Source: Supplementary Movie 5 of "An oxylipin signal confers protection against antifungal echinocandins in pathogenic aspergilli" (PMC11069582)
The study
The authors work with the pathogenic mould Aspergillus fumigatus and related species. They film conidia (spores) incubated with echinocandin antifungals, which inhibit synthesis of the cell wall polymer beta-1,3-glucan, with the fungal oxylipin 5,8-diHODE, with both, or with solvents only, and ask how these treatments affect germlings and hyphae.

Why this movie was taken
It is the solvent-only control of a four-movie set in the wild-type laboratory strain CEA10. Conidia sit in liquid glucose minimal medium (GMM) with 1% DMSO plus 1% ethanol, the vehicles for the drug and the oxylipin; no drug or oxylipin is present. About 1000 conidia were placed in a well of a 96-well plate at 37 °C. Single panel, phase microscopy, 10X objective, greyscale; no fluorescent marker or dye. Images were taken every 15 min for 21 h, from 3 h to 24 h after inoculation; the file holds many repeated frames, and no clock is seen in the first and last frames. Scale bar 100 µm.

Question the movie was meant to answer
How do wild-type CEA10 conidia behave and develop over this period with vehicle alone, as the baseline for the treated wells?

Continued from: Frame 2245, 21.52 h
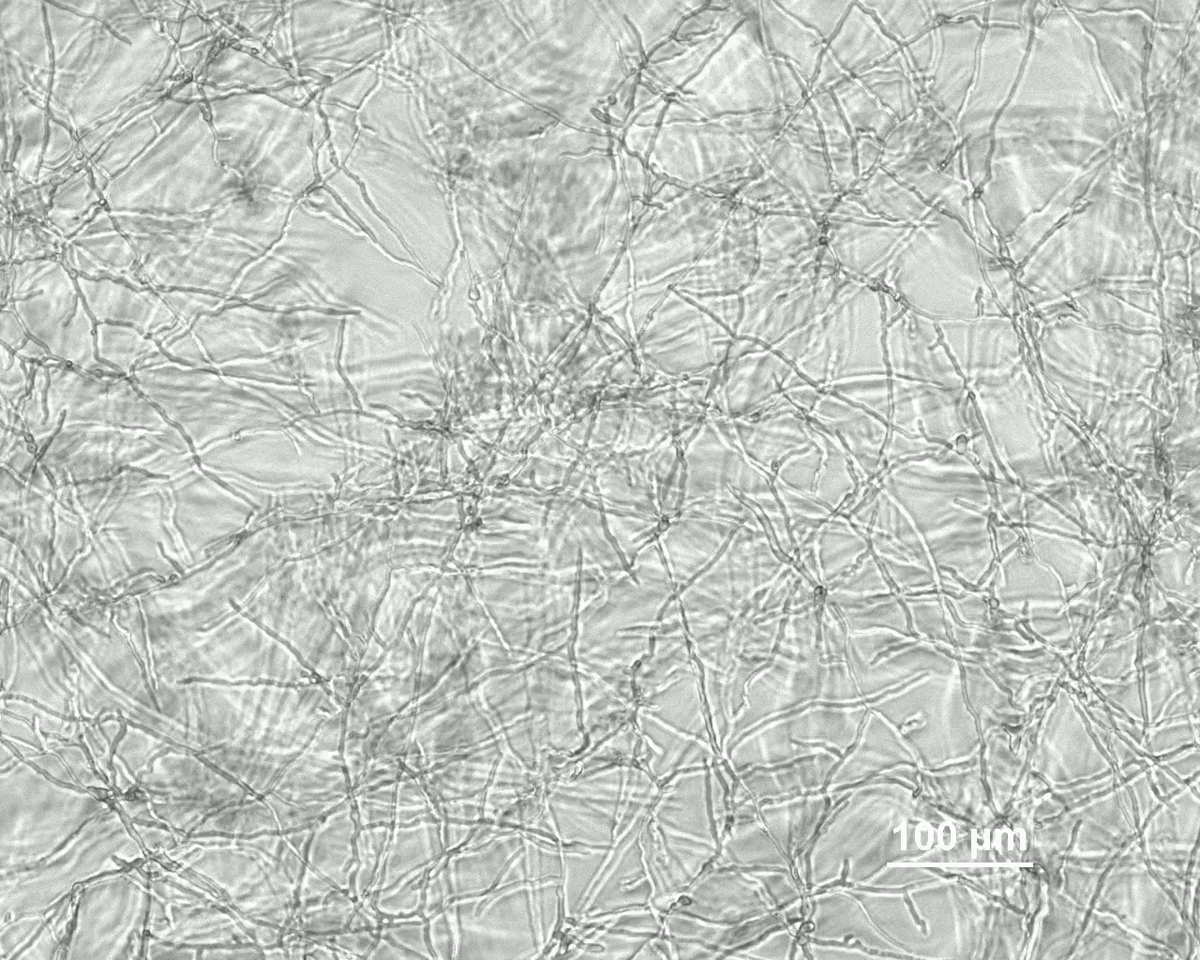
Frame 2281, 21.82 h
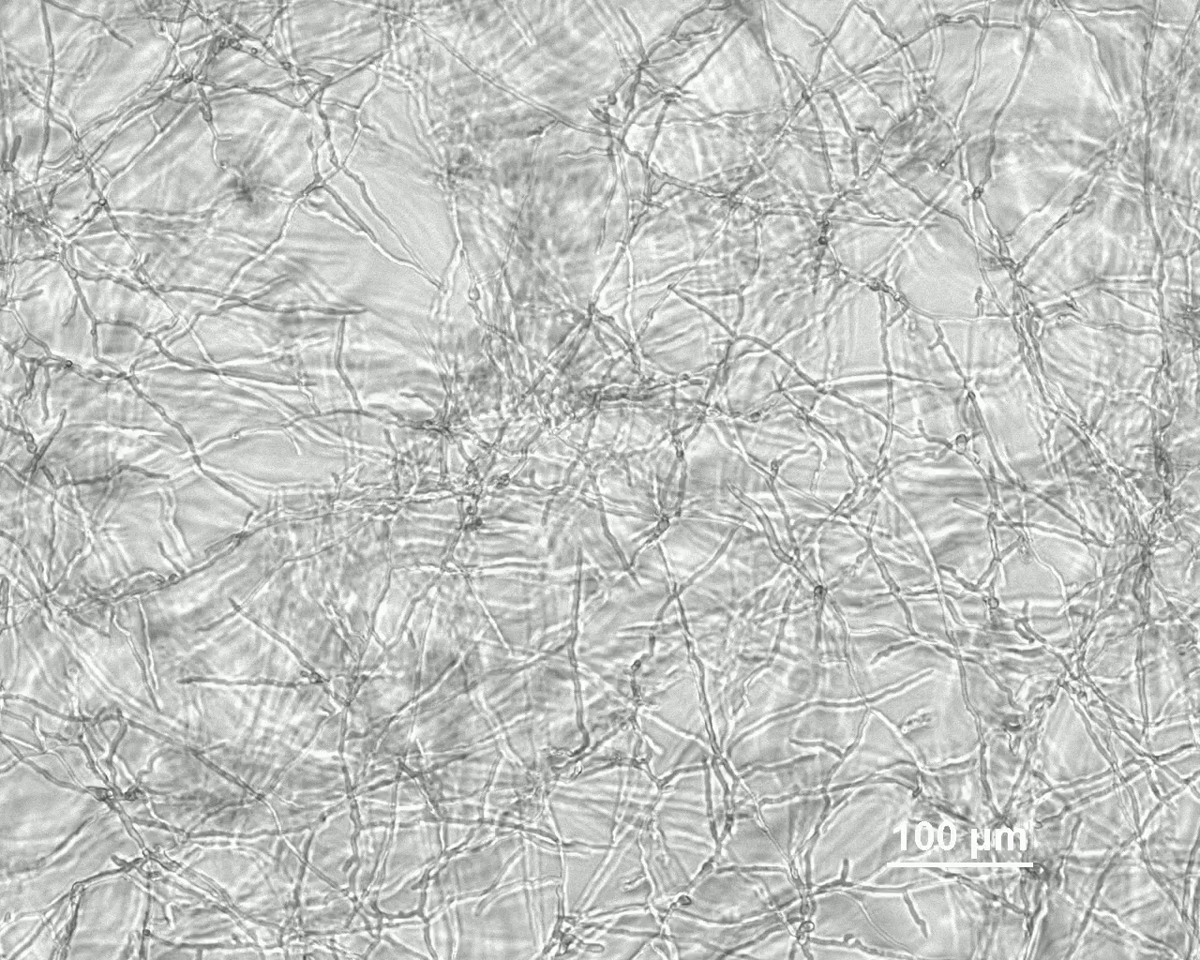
The mycelium grows still less, and the quiet now extends to the blurred hyphae above the floor. The two sharply focused ends beside the lower-left branched germling hold their positions, as do the branch ends at the lower right. The tip projecting into the left clearing creeps about 5 µm over two exposures, near 10 µm/h, a fraction of its earlier pace. Because the static ends stay sharp through successive exposures, I favour a real pause or strong slowing of these apices. No other set of tips visibly speeds up to take over, so vesicles diverted elsewhere are a poor explanation. Oxygen or nutrient limitation is more likely, though neither can be measured here.

Soft bands still change course and contrast a little, especially at lower left and around the central cluster, fitting drift or slow growth of floating hyphae. In the second exposure they change less than in the first, in step with the hyphae near the floor. Stationary hyphae keep their outlines without swelling or lysis, so slowing under vehicle does not look like wall failure.

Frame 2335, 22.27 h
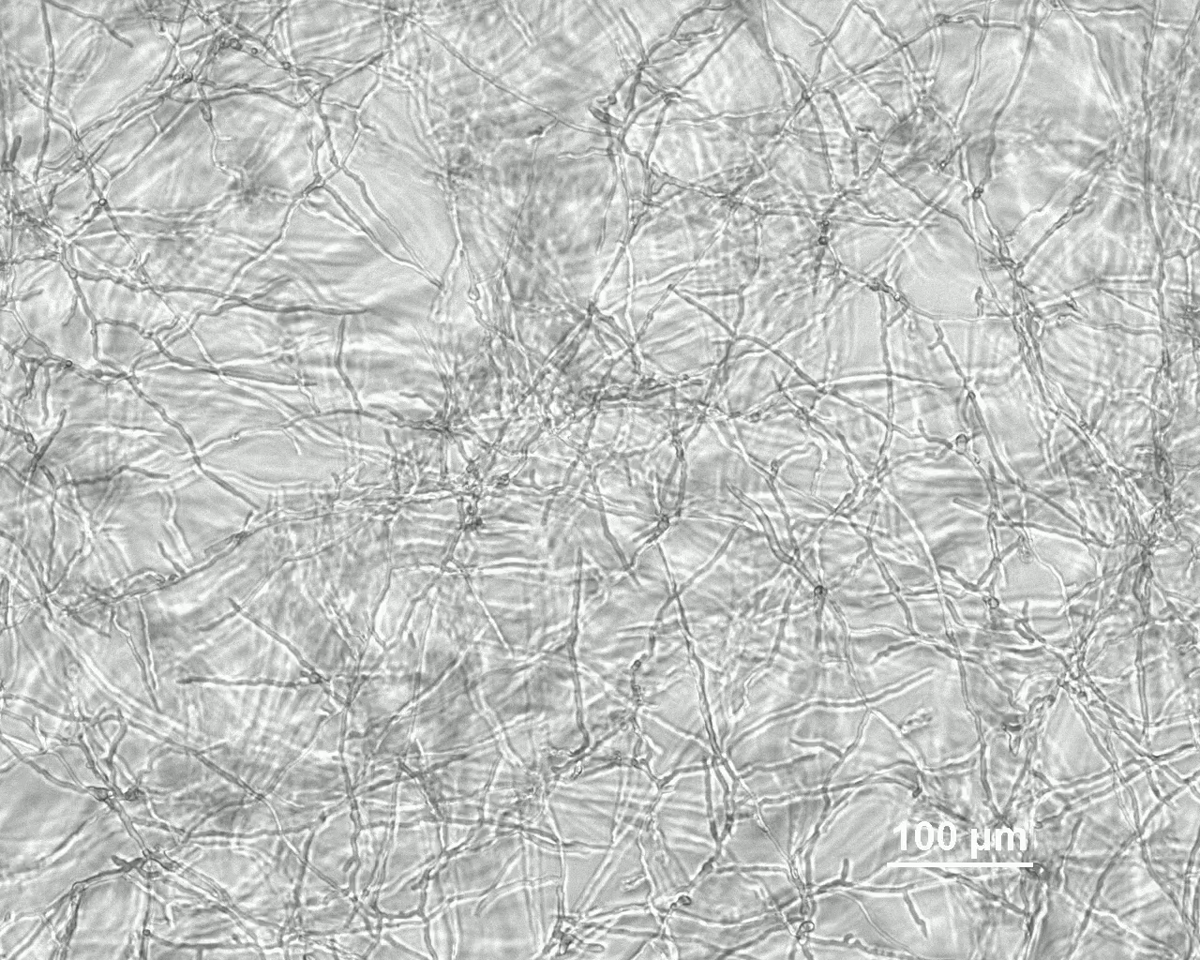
The mycelium has almost stopped extending, and this single exposure mainly continues the slowdown. The two sharply focused ends beside the lower-left branched germling and the branch ends at the lower right still hold their positions, while the tip projecting into the left clearing shifts by no more than a few micrometres. The two ends have stayed still and sharp for over an hour, so these apices are probably truly paused, with little net wall delivery at the tip. Local nutrient or oxygen depletion or crowding could cause this, and the movie cannot separate them.

The soft bands above still shift slightly, especially around the left clearing and at lower left, but they too change far less than before 21 h. The colony as a whole has therefore probably slowed strongly, although slow growth or drift of floating hyphae cannot be excluded. The paused hyphae keep their width and outline, with no visible swelling or lysis.

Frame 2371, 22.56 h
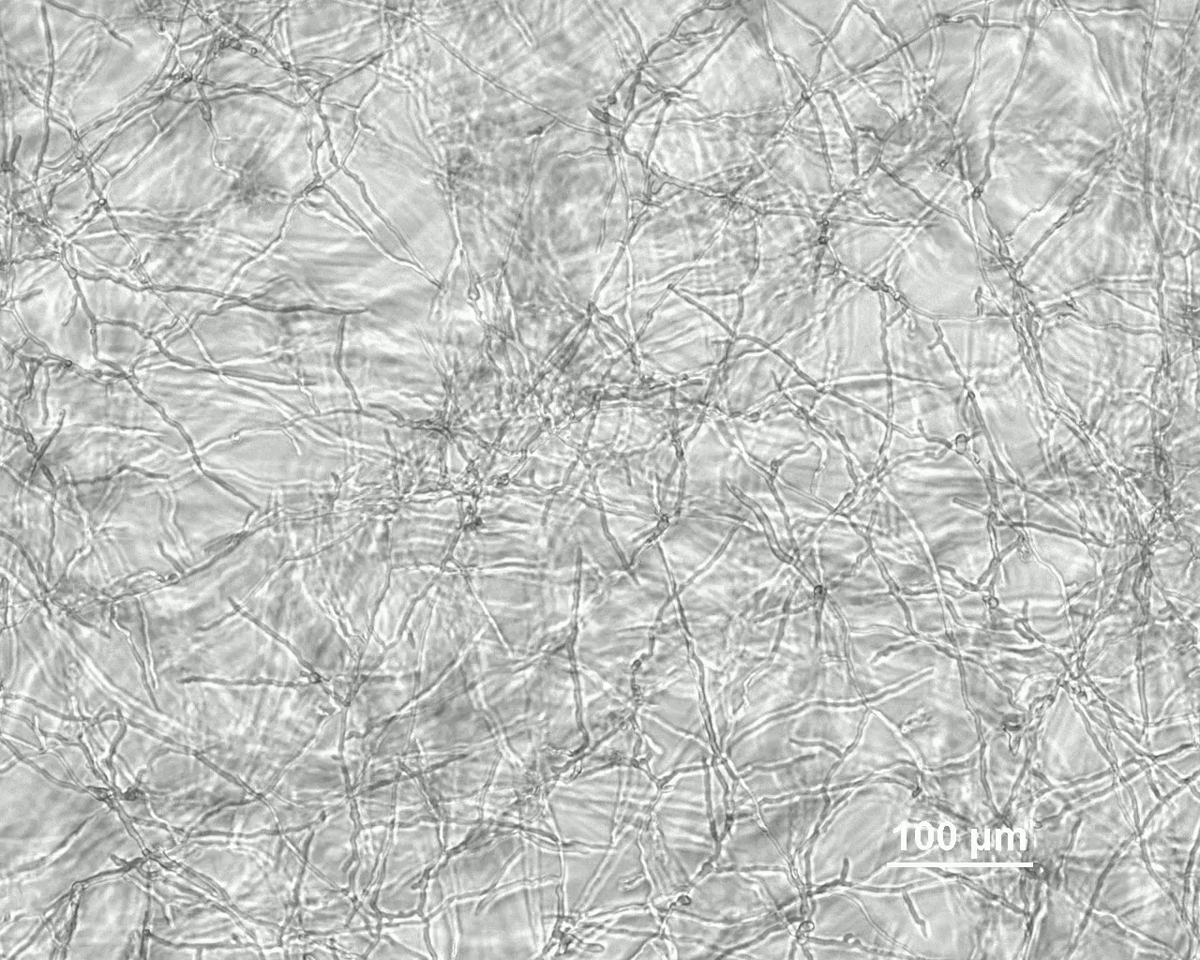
The mycelium near the floor remains almost at a standstill, and the clearest change is a small bodily rearrangement of loosely held hyphae. The two sharply focused ends beside the lower-left branched germling and the branch ends at the lower right still show no measurable advance. The two ends have now been paused for about an hour and a half, which strengthens the case for little net wall delivery at these apices, although its cause remains open.

At about 22.56 h, several hyphae around that branched germling sharpen or shift slightly in a single step, and the soft bands around them change course and contrast, while its two static arms keep their length. The rest of the field does not change in that step, so a focus shift is unlikely. Lifting or pulling by connected floating hyphae fits better than new growth along existing shafts. The paused hyphae show no visible swelling or lysis.

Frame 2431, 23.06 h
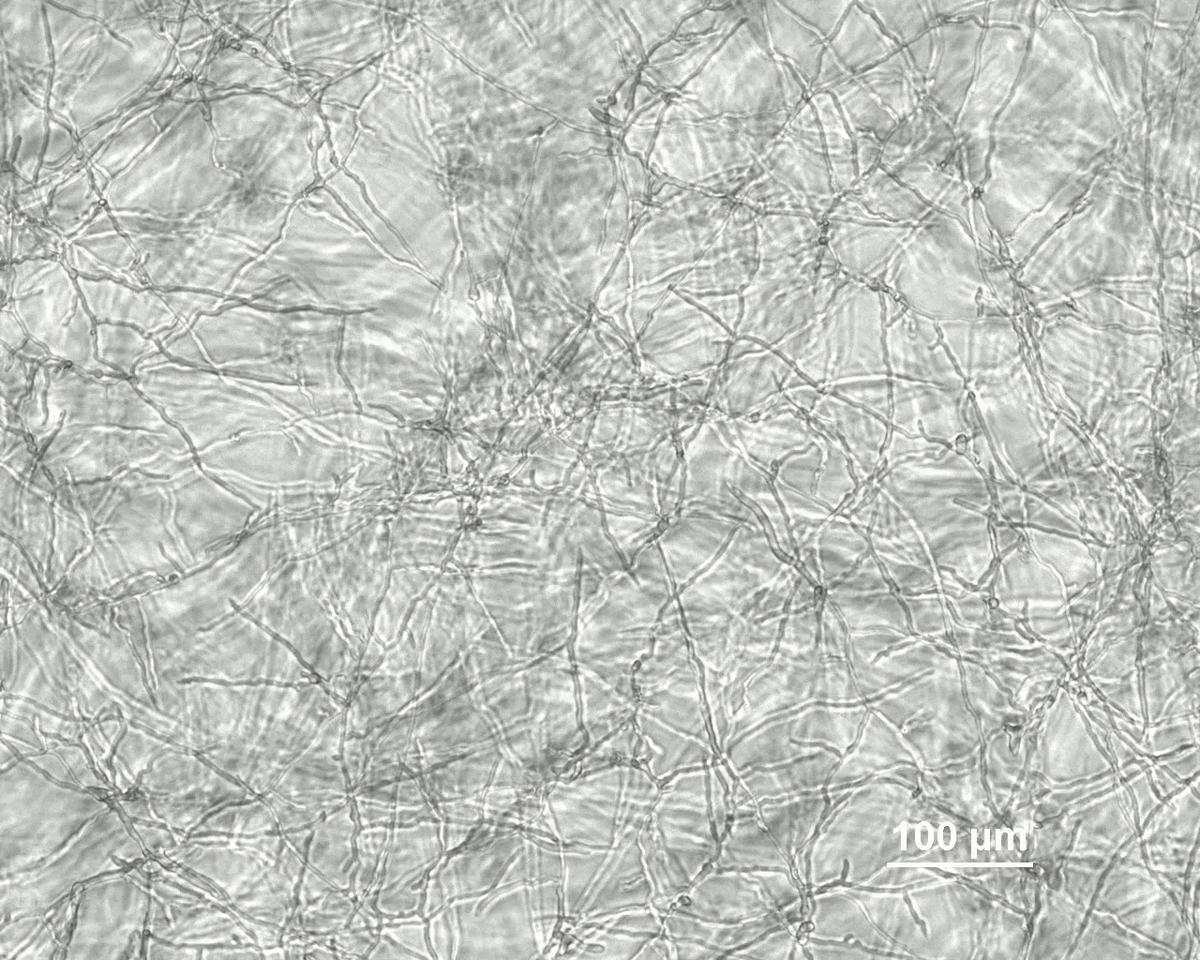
The mycelium near the floor stays almost at a standstill, and the remaining changes are small. The two sharp ends beside the lower-left branched germling and the stubs at the lower right hold their positions through both new exposures. The two ends have now been paused for about two hours, so these apices are probably adding almost no wall. The end of the hypha entering the left clearing gains a further 5 to 10 µm along its existing line, so the slowdown is not uniform. A small change in tilt could produce one such advance, but repeated small gains in the same direction fit slow growth better.

In the last exposure, a founding conidium above the central cluster loses some contrast but keeps its outline, while a hypha segment in the right half becomes sharper. This fits slight lifting and settling of a loosely anchored mesh, with a slight focus change as the alternative. The soft bands shift only a little. The paused hyphae show no swelling or lysis.

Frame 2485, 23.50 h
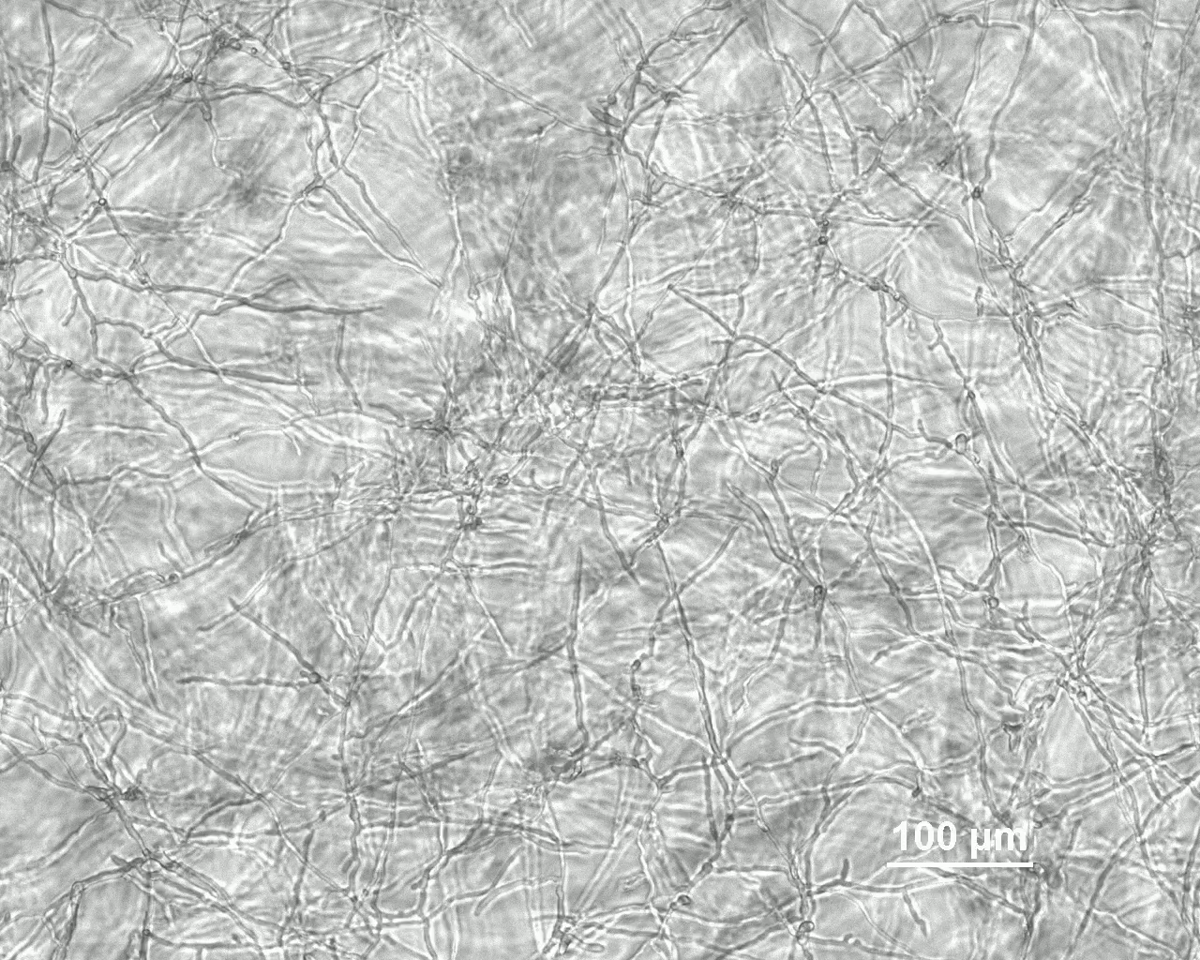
The mycelium near the floor remains almost static, which extends the plateau rather than opening a new phase. The two sharp ends beside the lower-left branched germling and the stubs at the lower right hold their positions, the two ends now for well over two hours. Their apices are therefore probably adding almost no wall. The long hypha projecting into the left clearing reaches only a few micrometres farther in this single exposure. Added to its earlier small gains, that makes roughly 10 µm since about 22.3 h on an unchanged course, so this apex is probably still extending slowly.

Most older shafts and junctions keep their courses, while a curved segment near the right-hand hub changes contrast and the soft bands overhead rearrange slightly. These changes fit small depth shifts of loosely held hyphae or a slight focus change. The paused hyphae show no visible swelling or lysis. Under vehicle, slowing thus leaves an outwardly intact mesh, although outline alone cannot establish viability or tell nutrient or oxygen limitation from crowding.

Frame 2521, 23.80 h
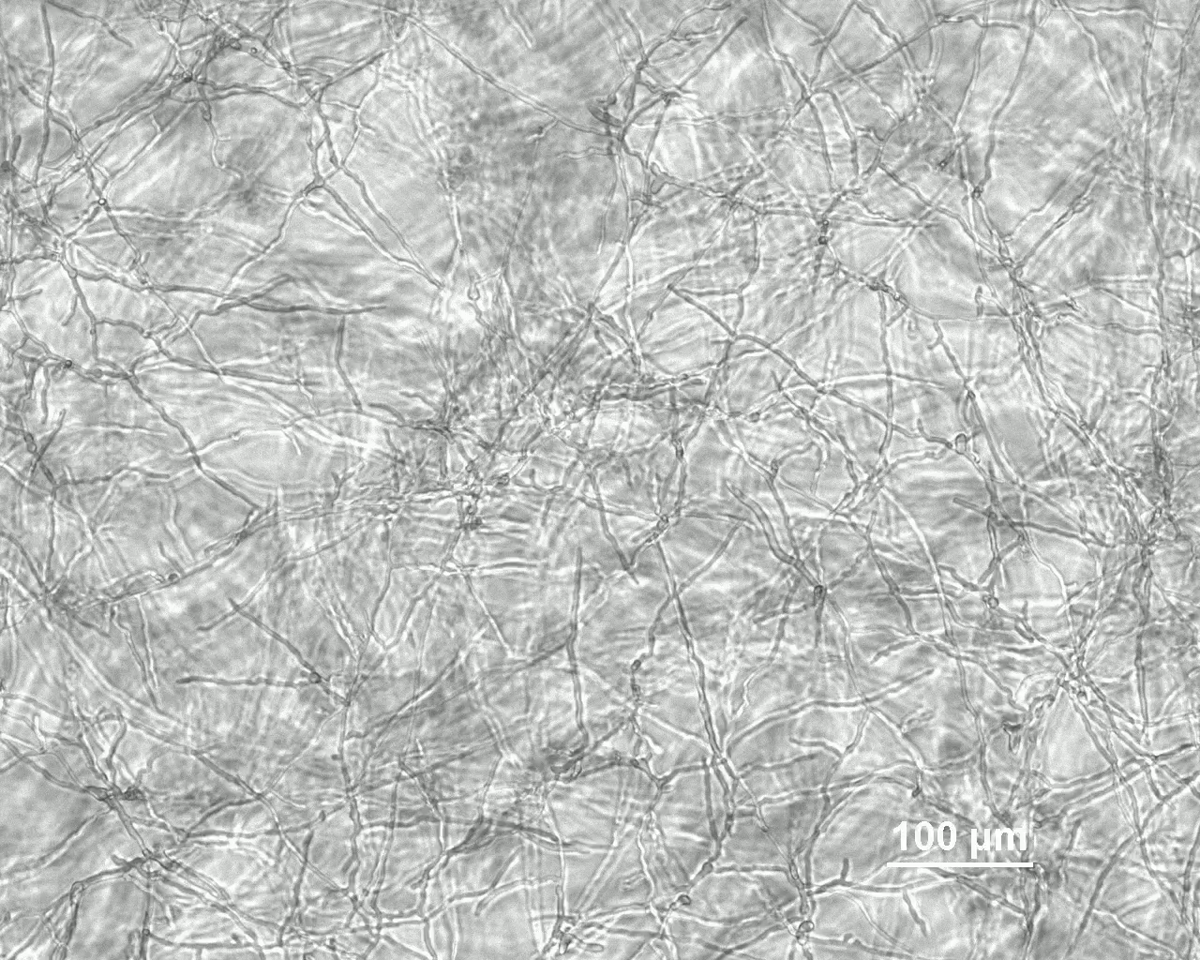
The mycelium is still at its plateau, with almost no new tip growth. The two sharp ends beside the lower-left branched germling and the stubs at the lower right hold their positions again, as do most branch ends bordering the left clearing, so these apices are probably still delivering almost no net wall. The hypha projecting into that clearing adds perhaps another 2 µm over two exposures, so even this exception is now close to a stop.

The founding conidium above the central cluster keeps a clear ring, while soft bands nearby change contrast slightly. Older shafts and junctions keep their courses and widths, with no visible swelling or bursting. The blurred hyphae overhead also change little, so there is no sign of vigorous growth above the floor, and the cause of the pause is still open.

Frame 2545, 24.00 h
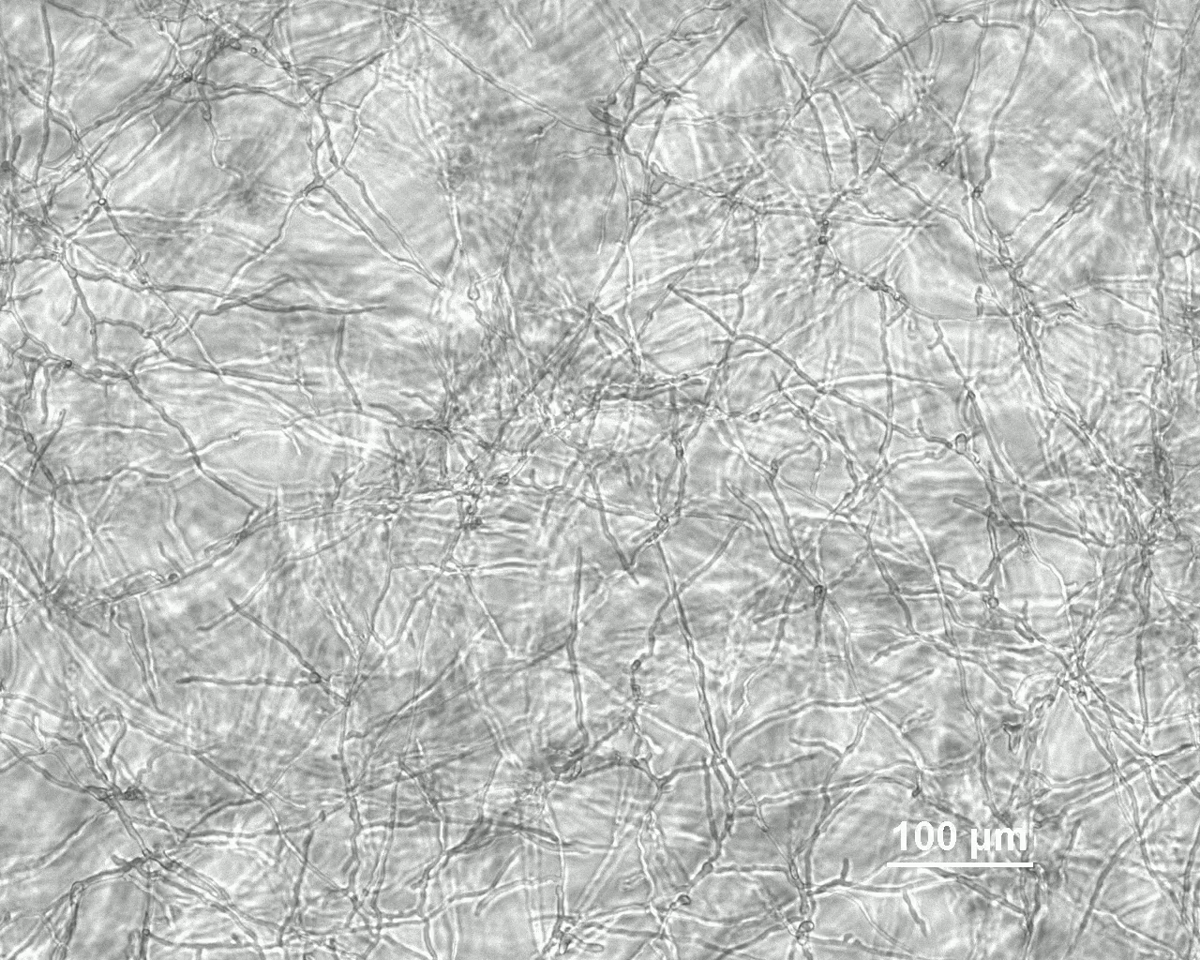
The mycelium shows no visible change in this last interval: every hypha, tip and even the soft bands overhead match 23.80 h. These frames repeat a single exposure, so their stillness adds no evidence that the paused apices remain paused.

The movie therefore ends with a dense, branched mesh whose hyphae near the floor keep slender, continuous outlines, with no visible swelling, bursting or conidiophores. As the vehicle baseline, CEA10 conidia swelled, germinated out of step, often set up a second growth axis, then extended and branched until their hyphae overlapped. Growth then slowed sharply at about 21 h, among followed tips near the floor and apparently in the hyphae above. Falling oxygen or nutrients, or crowding, probably contributed, but fusion and viability were not measured. Treated wells are therefore best compared with this one before the hyphae overlap, while individual germlings, tips and branches can still be followed.

